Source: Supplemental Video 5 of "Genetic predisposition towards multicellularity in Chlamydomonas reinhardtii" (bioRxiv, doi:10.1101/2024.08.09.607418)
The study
The authors mixed ten strains of this normally single-celled alga in equal proportions, then kept replicate populations for 40 weekly transfers, either with the predatory protist Paramecium tetraurelia or with selection for fast settling. Isolates picked for growing as groups of cells were purified on plates and compared with their founder strains.

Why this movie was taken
It belongs to a set of time-lapses of ancestral and evolved strains made to examine how they reproduce. It most likely shows an evolved isolate, but the file does not name the strain; by figure order it may be PS02-40-B (unsure). A diluted, vortexed culture grows in TAP medium in one well of a 96-well plate, with no predator. Single-panel transmitted light, no fluorescent marker, 200x, focused on cells at the well bottom. The methods give one image every 30 min for 72 h; this file has 114 frames, so its exact span is uncertain. No clock or scale bar is visible.

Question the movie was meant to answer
How do the cells in this strain reproduce, and if groups of cells are present, how do they arise?

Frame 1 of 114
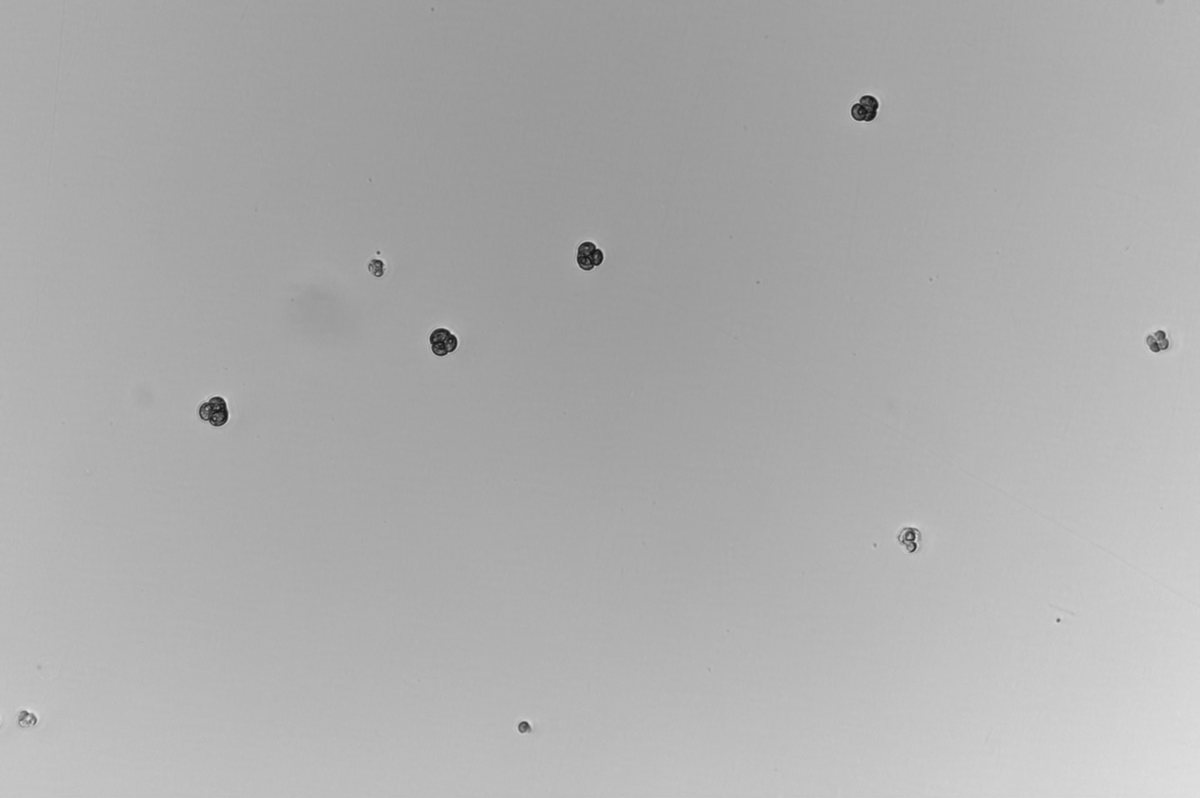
Chlamydomonas normally lives as single cells, each with one large cup-shaped chloroplast, two flagella and a glycoprotein wall. A cell grows many-fold in volume, resorbs its flagella, then divides rapidly several times inside the mother wall (multiple fission), giving 2, 4, 8 or more daughters. The daughters secrete a lytic enzyme that digests the mother wall, and they swim away. Groups can therefore form in two ways: sisters fail to separate after division, or separate cells meet and stick. Filming a diluted, vortexed culture without a predator tests which one this strain uses, because each isolated founder can be followed.

At the start, the population already contains groups. Four dense, dark clusters each show three or so rounded cells pressed together, probably four with one hidden beneath, which would fit two rounds of division. Their similar size and compact packing favour sisters held together by wall material, but one frame cannot exclude adhesion or divided cells about to hatch. Their darkness suggests intact, chloroplast-filled cytoplasm. The smaller, paler bodies are probably dying or inactive. The one farthest to the right is a tetrad of small pale cells, likely from a mother that divided twice, while the one below and to its left holds unequal, refractile contents in a partly empty outline; whether they grow will tell. The clusters lie far apart, so any early enlargement should come from growth and division rather than collision.

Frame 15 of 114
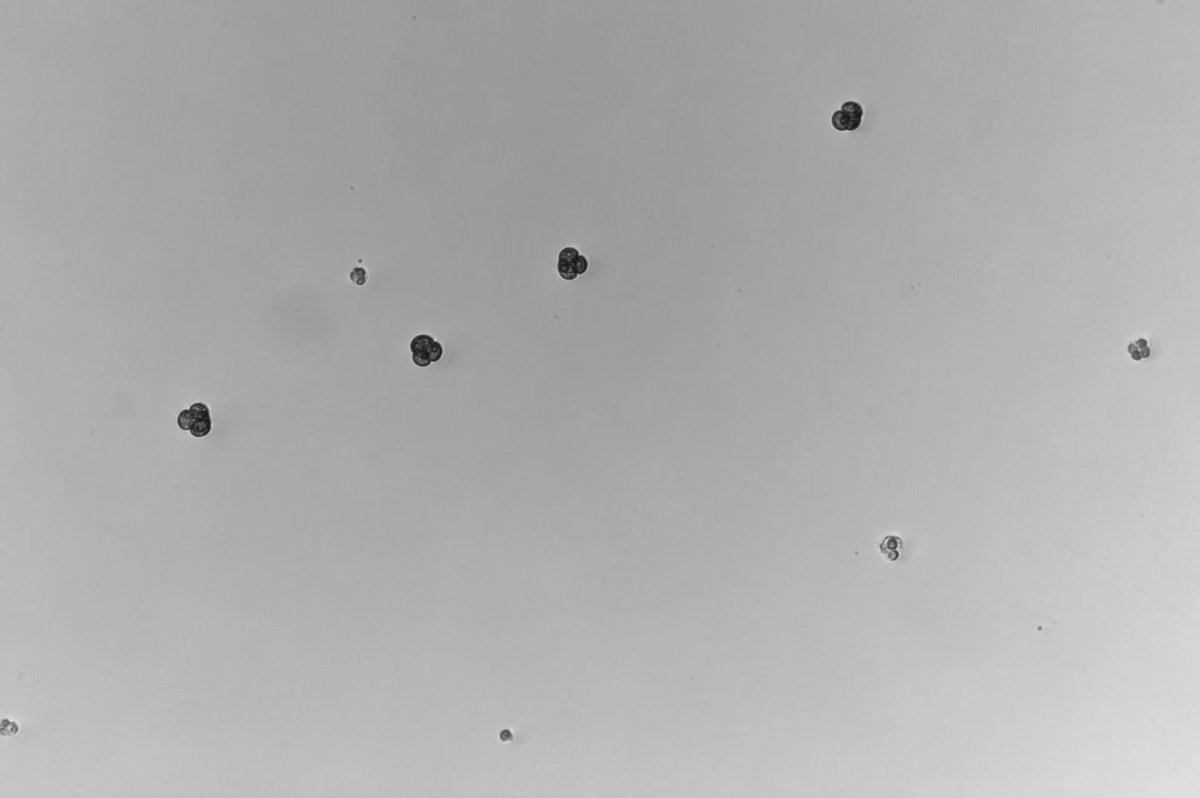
The cells in the four dark clusters are growing while they stay attached. Each cluster is roughly a tenth to a sixth wider than at the start, with the same three or so visible lobes in nearly the same arrangement, so existing cells have enlarged without any clear new division. If the diameter reflects volume, that is about a 1.4- to 1.5-fold gain over what would be 7 h at 30 min per frame. This looks like G1 growth, probably fuelled by acetate in the TAP medium plus any available light.

That weakens the idea that these were divided cells about to hatch: in ordinary Chlamydomonas, daughters usually leave the mother wall within hours, before much growth. Here probably the wall persists and stretches, or wall material still joins the cells. No cluster gained a neighbour or swam off; the whole field only drifted together. The pale bodies did not enlarge, supporting the view that they are dead or inactive.

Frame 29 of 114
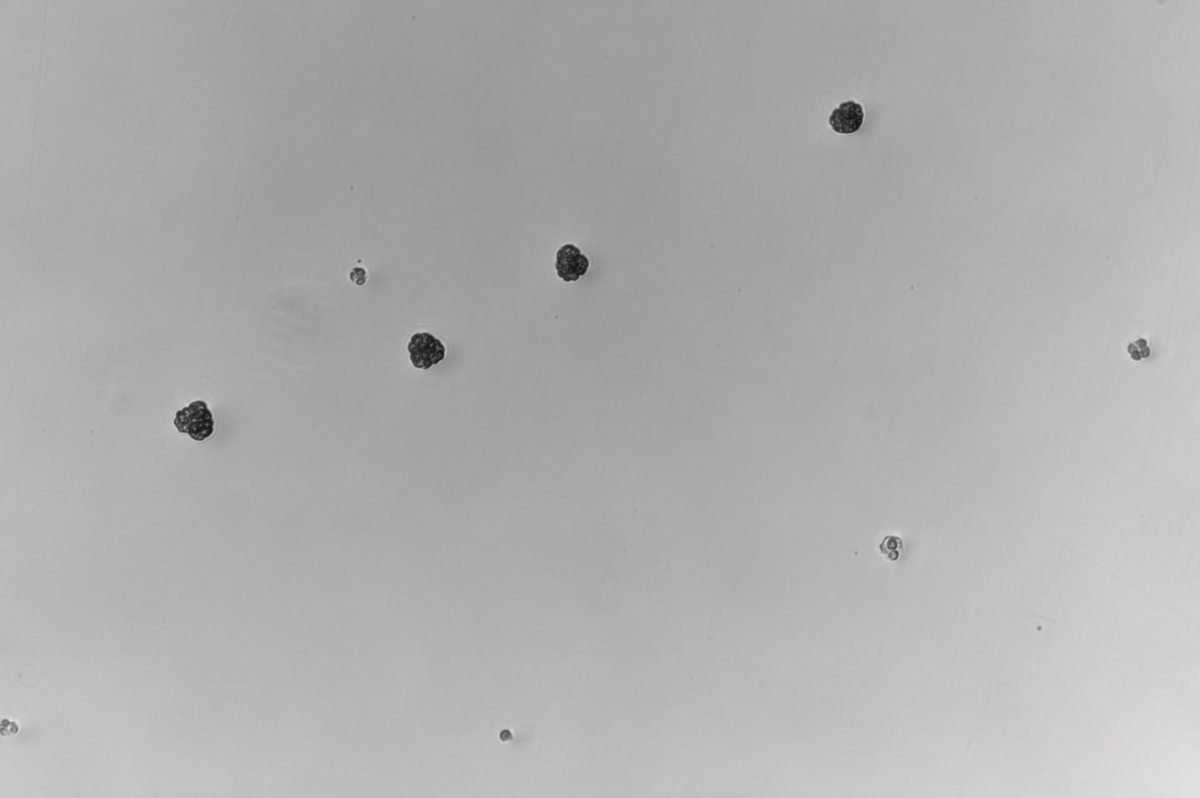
The cells in all four clusters have gone through multiple fission. By what would be 14 h, each large rounded cell has been replaced by a packet of smaller ones, giving the clusters a mulberry texture while traces of the old lobes survive in the outline. Cluster width still rose by about 11 to 16%, much as it did before division, so the groups kept expanding while their cells were being partitioned; growth and looser packing of the daughters could both contribute. In Chlamydomonas, cells that have grown past a commitment size run rapid S/M cycles, with larger mothers dividing more times (PMC10977881).

Division is not synchronous. A cleft appears in one cell of the uppermost cluster at about 8.5 h, the leftmost cluster's lower cell is clearly cleaved by 9 h and its left-hand cell by about 10.5 h. The middle-upper cluster starts near 10.5 to 11 h, with its right-hand cell cleaving only at about 12 to 12.5 h. So attached cells probably keep their own division timers.

No separate cell joined any cluster, so these new members arose by division in place. The daughters probably still sit inside their mothers' walls; whether they hatch is the next test. The pale bodies remain inert.

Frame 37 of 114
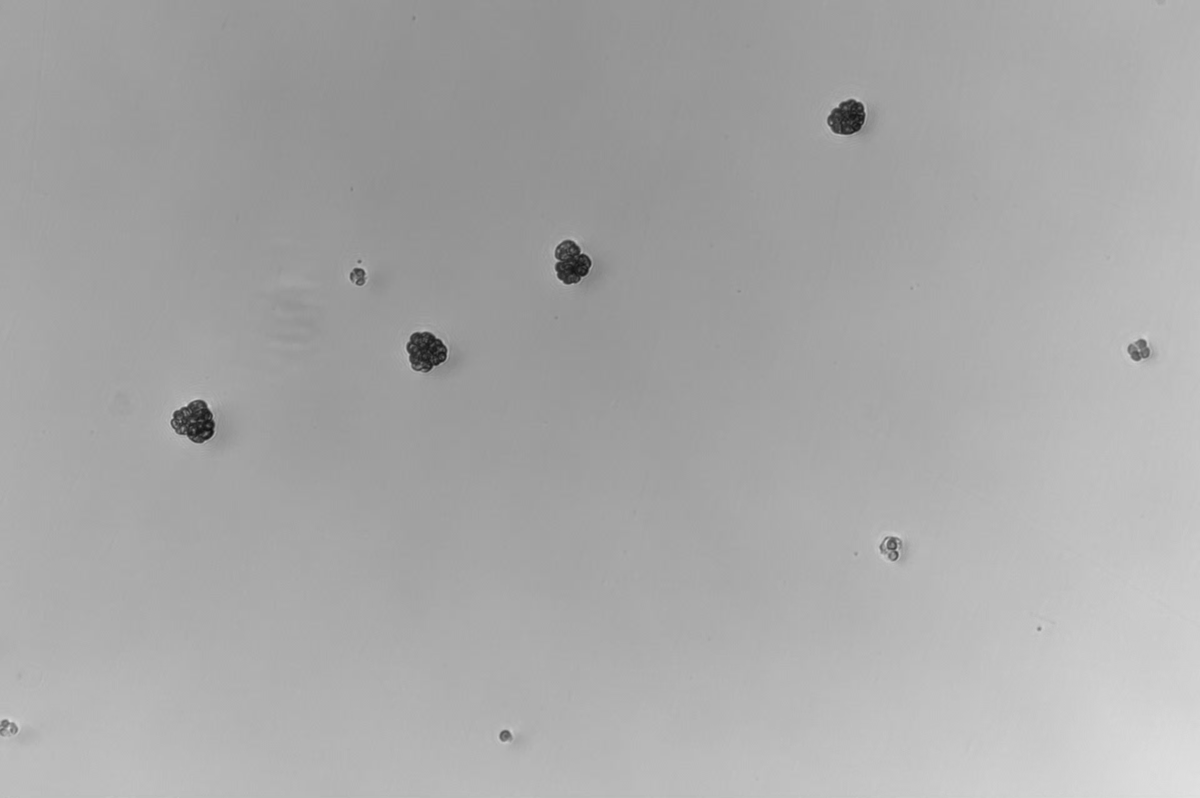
The new daughters are staying together and have probably begun to grow again, so division is enlarging each group instead of releasing swimmers. Over what would be 4 h, all four clusters widened by roughly a tenth, and their cells became rounder and more distinct, with no clear sign of another round of cleavage. Some of the spread may come from daughters rounding up as the surrounding wall loosens or stretches, rather than from growth alone.

The middle-upper cluster shifts most: within one 30 min interval, at about 14.5 h, one packet of daughters, probably from a single mother, bulges out and leaves a cleft, then stays attached. So abrupt a shift fits a sudden release of strain better than growth. This suggests that the packets are linked but not rigidly, perhaps by remnants of older mother walls; it could be the start of fragmentation.

No cell leaves or joins any cluster. Failed or delayed hatching therefore remains the best explanation, although the walls themselves cannot be resolved. The pale bodies remain unchanged.

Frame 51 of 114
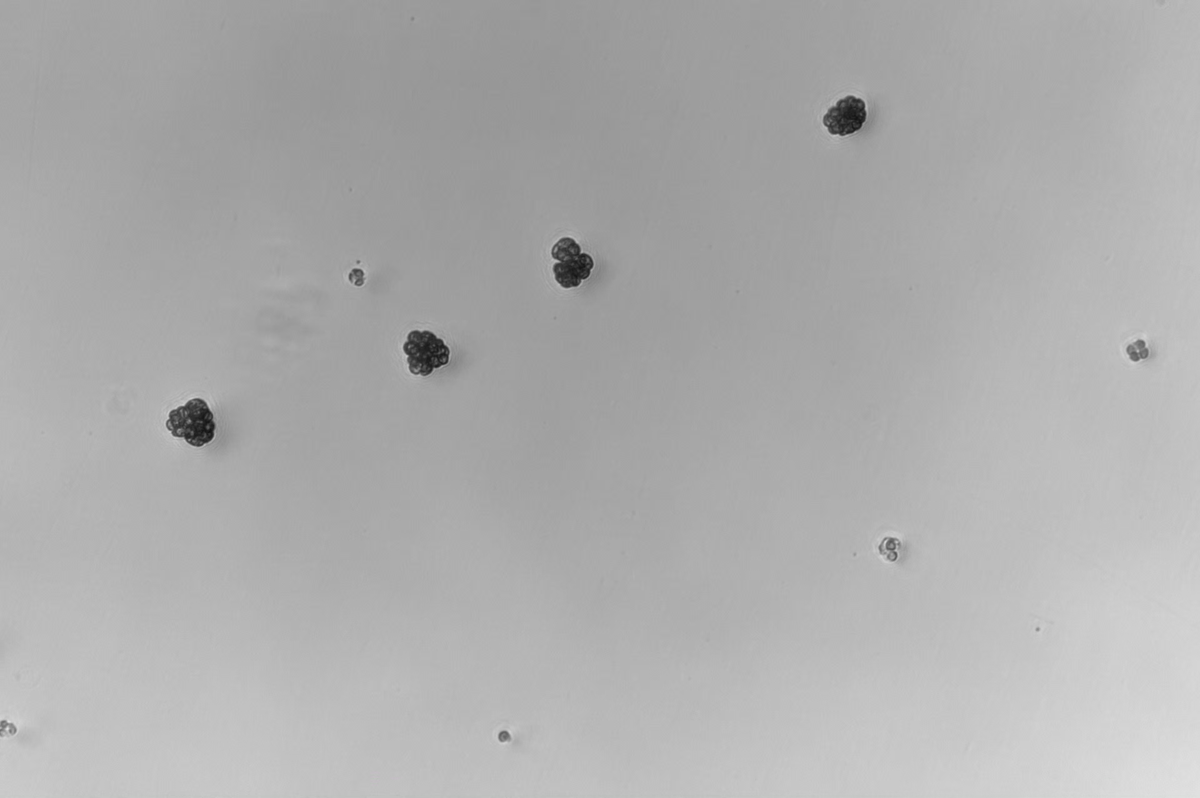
The daughters are in a second growth phase, still attached to their siblings. Over what would be 7 h, all four clusters widened gradually by roughly a tenth to a sixth, while their cells kept much the same arrangement and individual lobes swelled. No new cleavage is clear. That pace resembles the growth before the first division, and because it continues long after cleavage ended, rounding up or wall loosening alone is now a weaker explanation. The cells are probably in G1, not yet large enough for another round of multiple fission.

No packet has emptied or lost cells, about 11 h after the divisions seen by 14 h. Ordinary daughters would usually have hatched by then, so persistent attachment fits better than a brief delay. In the middle-upper cluster, the displaced packet stays joined across its cleft, so that opening has not led to fragmentation so far. Retained wall or matrix probably holds the packets, but it is not resolved. The pale bodies remain inert.

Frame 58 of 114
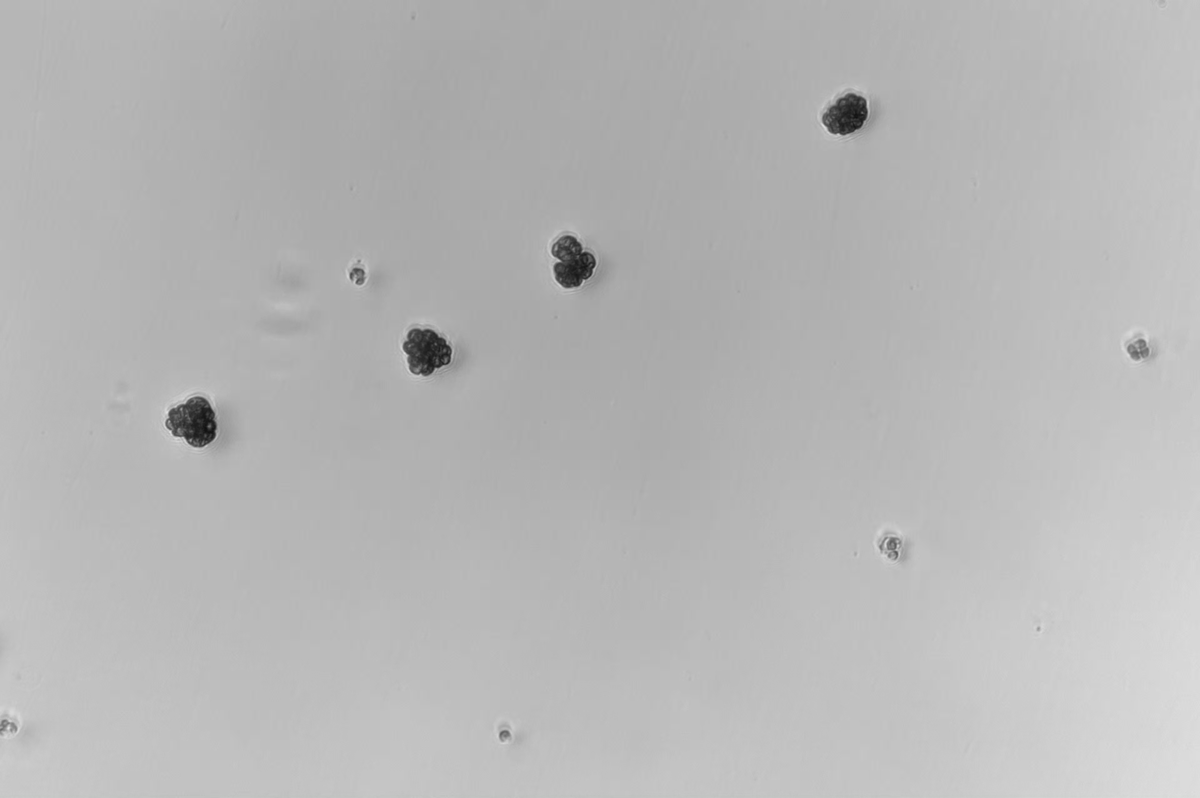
The attached daughters are still in their growth phase, and nothing else in the system visibly changed. Over what would be 3.5 h, the clusters widened by only about a twentieth, with the same lobes in the same places. That is close to the earlier pace, so growth has probably not stalled. The cells look darker and less distinct at the end, but this comes with a focus shift that also puts bright rims around the inert bodies, so it should not be read as cleavage or new wall material.

Roughly 14 h after the divisions, no packet has hatched or shed a cell, and the displaced packet in the middle-upper cluster is still joined across its cleft. Because these daughters started much smaller than their mothers, a long G1 before the next multiple fission is expected. If they divide while still attached, successive generations will be nested within one group. The pale bodies still show no growth.

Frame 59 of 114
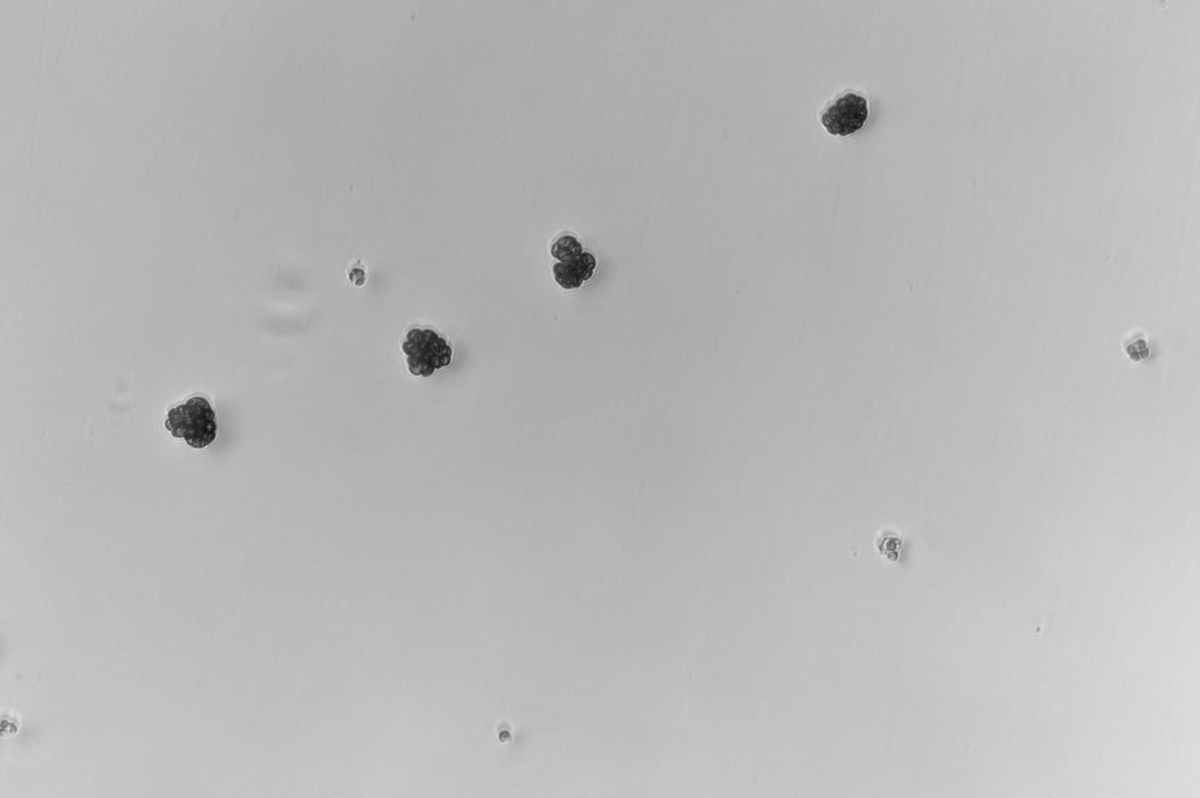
The attached daughters show no visible change over this single step (30 min by the stated interval). All four clusters keep the same lobes and outlines, and the displaced packet in the middle-upper cluster still sits across its cleft. At the recent pace, growth would add less than a hundredth to cluster width in this time, too little to see, so the stillness does not mean the cells have stopped growing.

It does argue against a burst of division or hatching here. In Chlamydomonas each fission round takes roughly half an hour to an hour, and swimmers can leave within minutes of wall digestion, yet no lobe is newly subdivided and no packet has emptied. The cells are therefore probably still in G1, with siblings held by wall or matrix that cannot be resolved. The pale bodies remain inert.

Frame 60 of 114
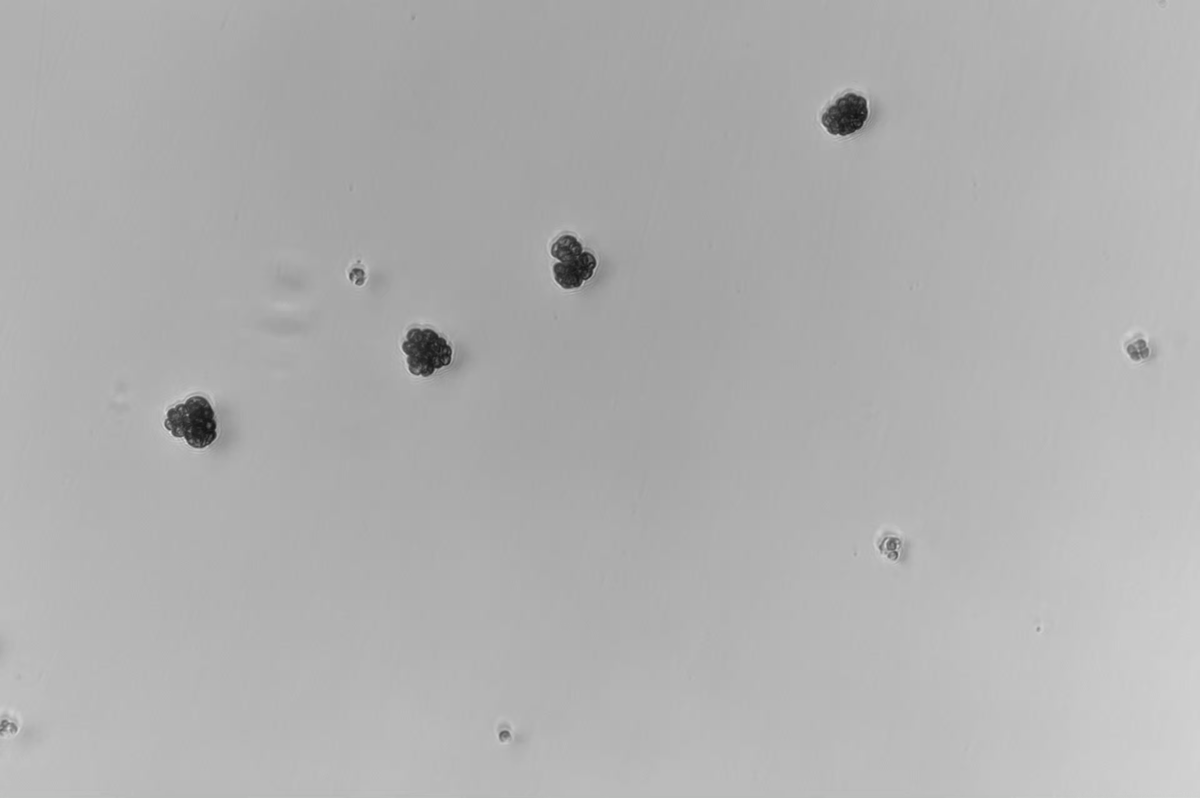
The clusters did not visibly change over this 30 min step. Every lobe keeps its place, no daughter has subdivided or left, and the displaced packet in the middle-upper cluster remains attached, so the cells are probably still in slow G1 growth.

The inert bodies are just as still. The pale tetrad farthest to the right keeps its four small cells in the same packing, about 29.5 h after filming began. Its daughters have neither separated nor grown. The body below and to its left keeps its unequal, rounded, refractile contents, which look more like degenerating cells. Death or arrest after division could explain the tetrad's failure to hatch, so it is weak evidence about normal reproduction here. The dark clusters are the stronger evidence, because their cells stayed together while clearly alive and growing.

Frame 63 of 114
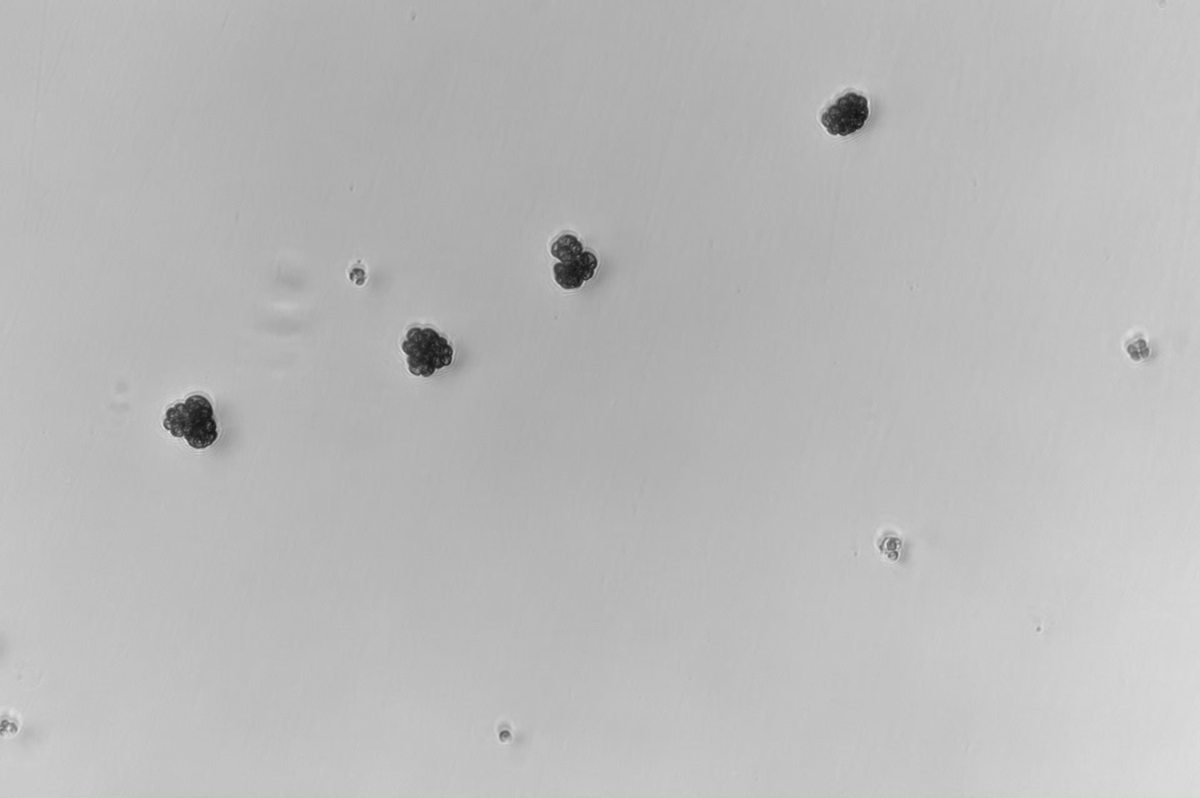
The attached daughters are still in their slow growth phase, with no other visible change over what would be 1.5 h. All four clusters keep the same lobes, with no new cleavage and no cell leaving or joining. They widened by only about 2%, close to the pace of the preceding hours, so growth has continued rather than stalled.

The stillness does say something about motility. Each cluster holds its position and orientation from one image to the next, whereas groups with freely beating flagella would probably tumble or swim out of view within 30 min. The daughters therefore probably have no working flagella, or have them trapped inside wall or matrix, as in the nonmotile palmelloid groups known from other Chlamydomonas work; flagella cannot be resolved here, and sticking to the well bottom could also hold the groups still. About 17 h after the divisions, this fits cells that stayed together after fission rather than swimmers that gathered. The pale tetrad and other inert bodies remain unchanged.

